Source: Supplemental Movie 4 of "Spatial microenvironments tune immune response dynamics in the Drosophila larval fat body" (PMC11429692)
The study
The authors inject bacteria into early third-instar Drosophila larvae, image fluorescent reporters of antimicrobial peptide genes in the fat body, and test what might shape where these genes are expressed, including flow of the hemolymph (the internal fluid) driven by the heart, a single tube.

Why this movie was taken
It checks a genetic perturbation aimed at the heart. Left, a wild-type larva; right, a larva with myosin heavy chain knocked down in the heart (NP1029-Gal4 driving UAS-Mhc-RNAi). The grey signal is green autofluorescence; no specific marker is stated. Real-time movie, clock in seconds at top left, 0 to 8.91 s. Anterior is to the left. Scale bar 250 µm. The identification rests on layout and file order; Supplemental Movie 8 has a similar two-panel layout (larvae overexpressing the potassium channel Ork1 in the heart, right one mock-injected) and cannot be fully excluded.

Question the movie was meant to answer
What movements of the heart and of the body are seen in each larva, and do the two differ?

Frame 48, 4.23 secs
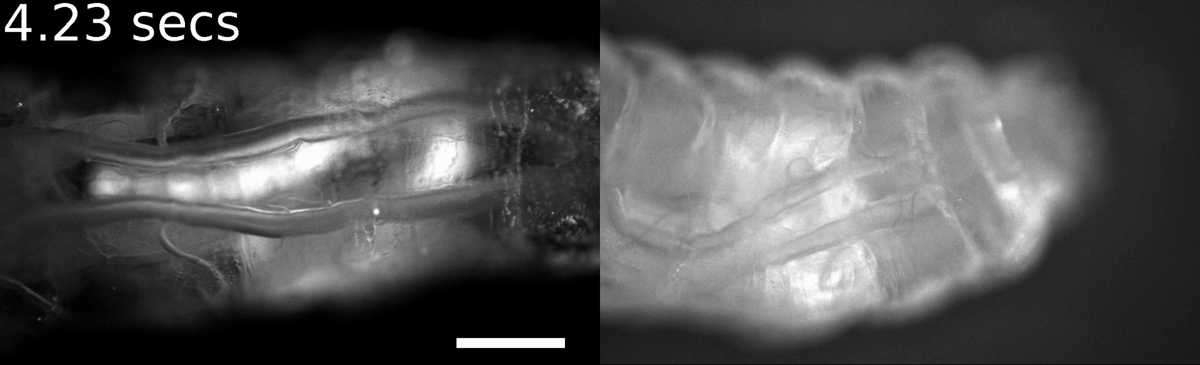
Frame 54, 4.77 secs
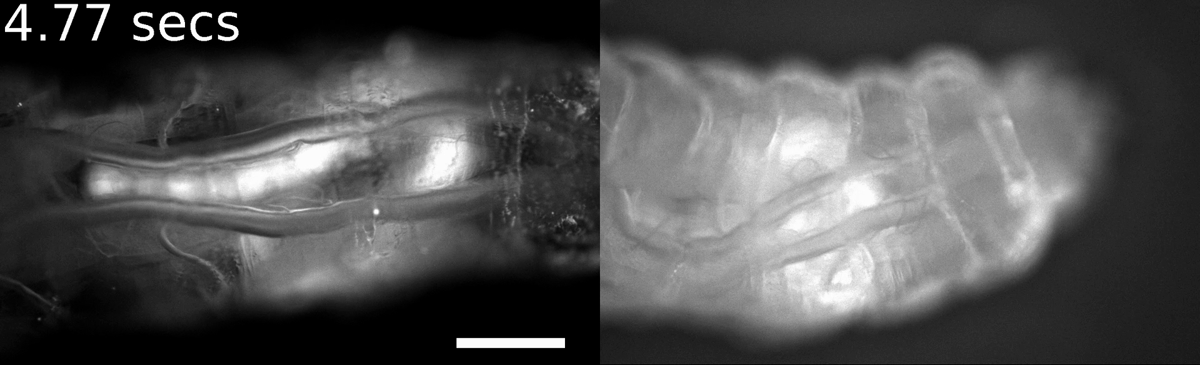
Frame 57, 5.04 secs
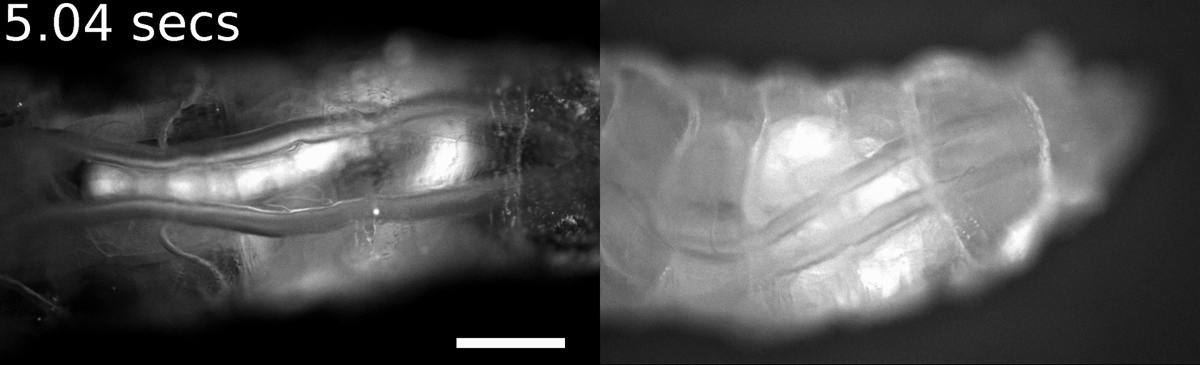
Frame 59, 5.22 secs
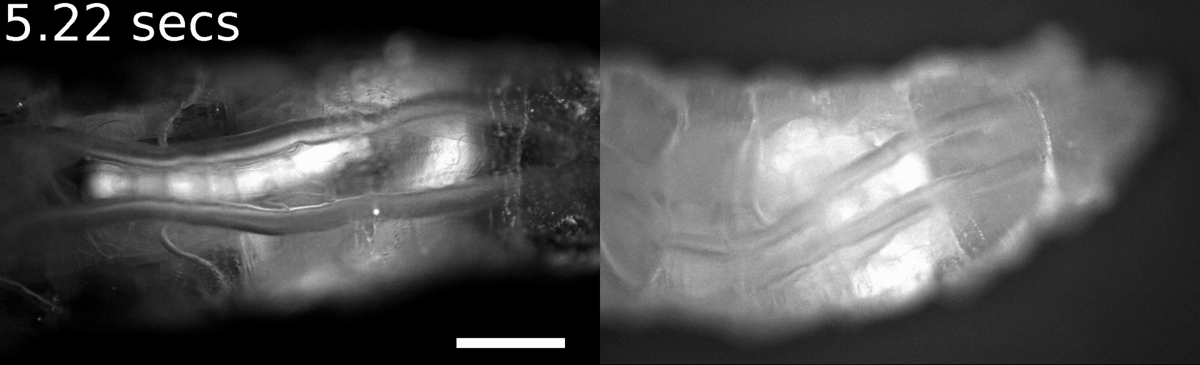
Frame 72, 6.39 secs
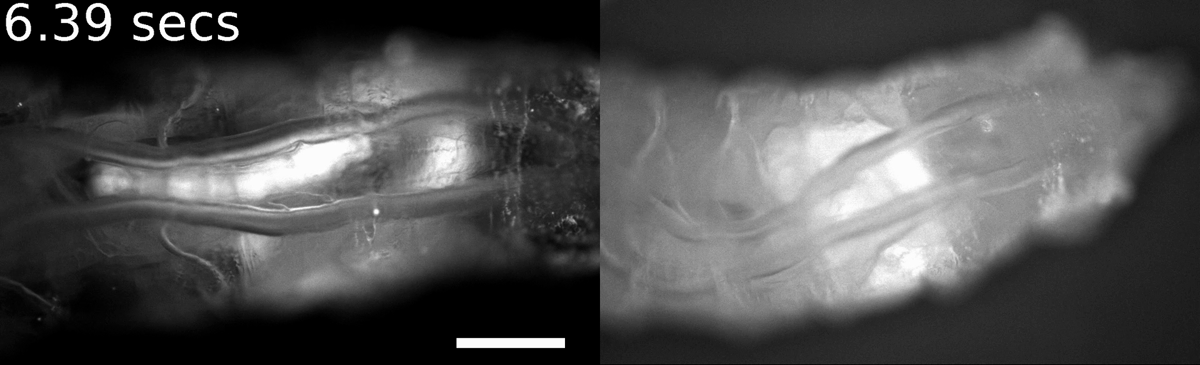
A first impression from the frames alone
Probable gut slides tailward past the body wall and stops at a fold, like a loose piston. The tissue moves tailward past a nearly still fold, then its rear edge stops and stays sharp beside a fold to the end of the movie. In other larvae, viscera are known to move partly independently of the body wall during crawling. Such sliding must displace hemolymph and might mix bacteria or immune signals in a larva whose heart shows no beat. This bears on how well a heart knockdown removes flow. The sliding is seen; the mixing is a guess.

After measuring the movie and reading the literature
Probable gut slides inside a crawling larva
In one fly larva whose heart muscle was disabled, bright tissue that is probably gut slid about 0.12 mm along the body beneath a nearly still body wall, forward as the tail shortened and back as it lengthened.

First, what is missing: no gut label, no restraint of the tail, no beads, and no moving control larva. Tissue identity, cause and mixing are therefore untested.

When a fly larva shortens and lengthens its tail, what happens to the organs inside? In the right-hand larva, taken to be the heart-myosin knockdown, a strongly fluorescent tissue between the two tracheal trunks moves tailward by about 50 px (115-120 µm) between frames 53 and 62, while folds and surface dots of the body wall drift 3 to 38 px the other way. Forward and backward tracking agree (51 and 49 px), and kymographs show the same crossing. At the start of the movie the opposite happens: as the tail shortens, the tissue moves 57 px headward past an upper fold that stays put. So 2 of 2 strokes in one larva show the slide. Opposite motions in one image exclude drift; frames are neither repeated nor saturated.

The simplest reading is visceral pistoning: inner organs shift with the tail inside a wall that stays nearly in place. The fit is not perfect. Trunk points move less than the tissue in most tracks (29-35 px), and features above the trunks shift only 8-17 px. The organs do not move as one plug.

Does a fold stop the tissue? That stays open. The tissue is nearly still by frames 57-58, while the tail outline continues to extend. This would fit a stop at the fold, but equally a gut reaching its rest length. The edge becomes crisper at the fold, and before the stroke another edge lined up with another fold, so shading by the wall may sharpen the border.

Does it matter for immunity? The paper already states that flow from body wall contractions persists without a heartbeat, shown in its Supplemental Movie 7. In media-8, which matches that movie by content, a flank patch of bacteria shifts about 17 px during one contraction and is back near zero by frame 200, with the pericardial row moving about 1 px. Figure 4 shows posterior dye staying mainly posterior at 5 minutes without a heartbeat, so such strokes do not replace the heart for fast transport. The left larva barely moves, so the slide cannot be credited to the knockdown.

A piston phase coupling head and tail is in the standard account of larval crawling (PMC9199175). Visceral pistoning itself I recall from papers I could not open. Contraction-driven flow outside the heart is shown in mosquitoes (PMC2944847). The slide is real and, I judge, of a known kind.

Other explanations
1. Fold as mechanical stop. For: tissue ends at the fold, nearly still by frames 57-58 while the tail outline moves on. Against: an attached gut reaching its rest length would look the same; by eye the bright zone above the trunks comes to lie on both sides of a more anterior fold (1 fold, not tracked there). About 20%.
2. Optical masking: tissue continues beneath a more opaque segment and the edge is its shadow. For: edge contrast rises from about 60 to about 90 at the fold; straight edges line up with it above, between and below the trunks; in the contracted state the edge above the trunks lined up with another fold, x about 850. Against: tracked texture also stops. As contributor to the sharp edge about 40%; it cannot make the between-trunk slide.
3. Bright block fixed to the wall: excluded for that block. Features above the trunks may be wall-fixed.
4. Whole-larva drift: excluded by opposite motions. Focus at the tail does change.
5. Fat body carried along, not gut: about 25%; no marker.
6. Effect of heart knockdown: cannot be judged; no moving control.
7. Gut peristalsis of its own: about 10%; the reversal with the tail speaks against it.

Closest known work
Nearest opened: PMC9199175, Drosophila larval stride with a piston phase in which head and tail move together, citing Heckscher, Lockery and Doe 2012. Same: tail motion coupled through the body. Differs: passages read do not treat gut displacement or hemolymph.
PMC11429692 (opened): same animals; residual flow from contractions; no organ sliding in the passages read.
PMC2944847 (opened): mosquito abdominal contractions speed extracardiac hemolymph flow, by microspheres. Differs: species, stage, beating heart, no gut sliding.
PMC6624193 (opened): gut autofluorescence only.
PMC3616270 (opened): A8/9 contract together at the start of a forward wave; no viscera found.
PMC11265794 and PMC10075400 (opened): no match for visceral, piston or gut.
PMC6465363: abstract only.
From memory, untested: visceral pistoning in Heckscher et al. 2012 and in Manduca (Simon et al. 2010); neither could be opened (a check tried PMC3646518, an id I guessed).
Left as new: only a measured stroke in one heart-knockdown larva.

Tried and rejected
Trunk loop template in the tailward stroke: lost lock at frame 57 (r = 0.31). Lower bright patch: forward and backward tracks disagree. Edge finder jumped to the fold at frames 55-56 and likely at 1-5. My first draft said that tissue, trunk and tail stop together; frame-by-frame tracks do not support that, and it is withdrawn. 
media-8: gut not visible. media-9 (taken to be Supplemental Movie 8): no tail stroke in the four frames viewed. media-6: live bacteria, gut slide not measured. media-4 and media-5: renderings. Literature searches gave no openable primary report of visceral pistoning.

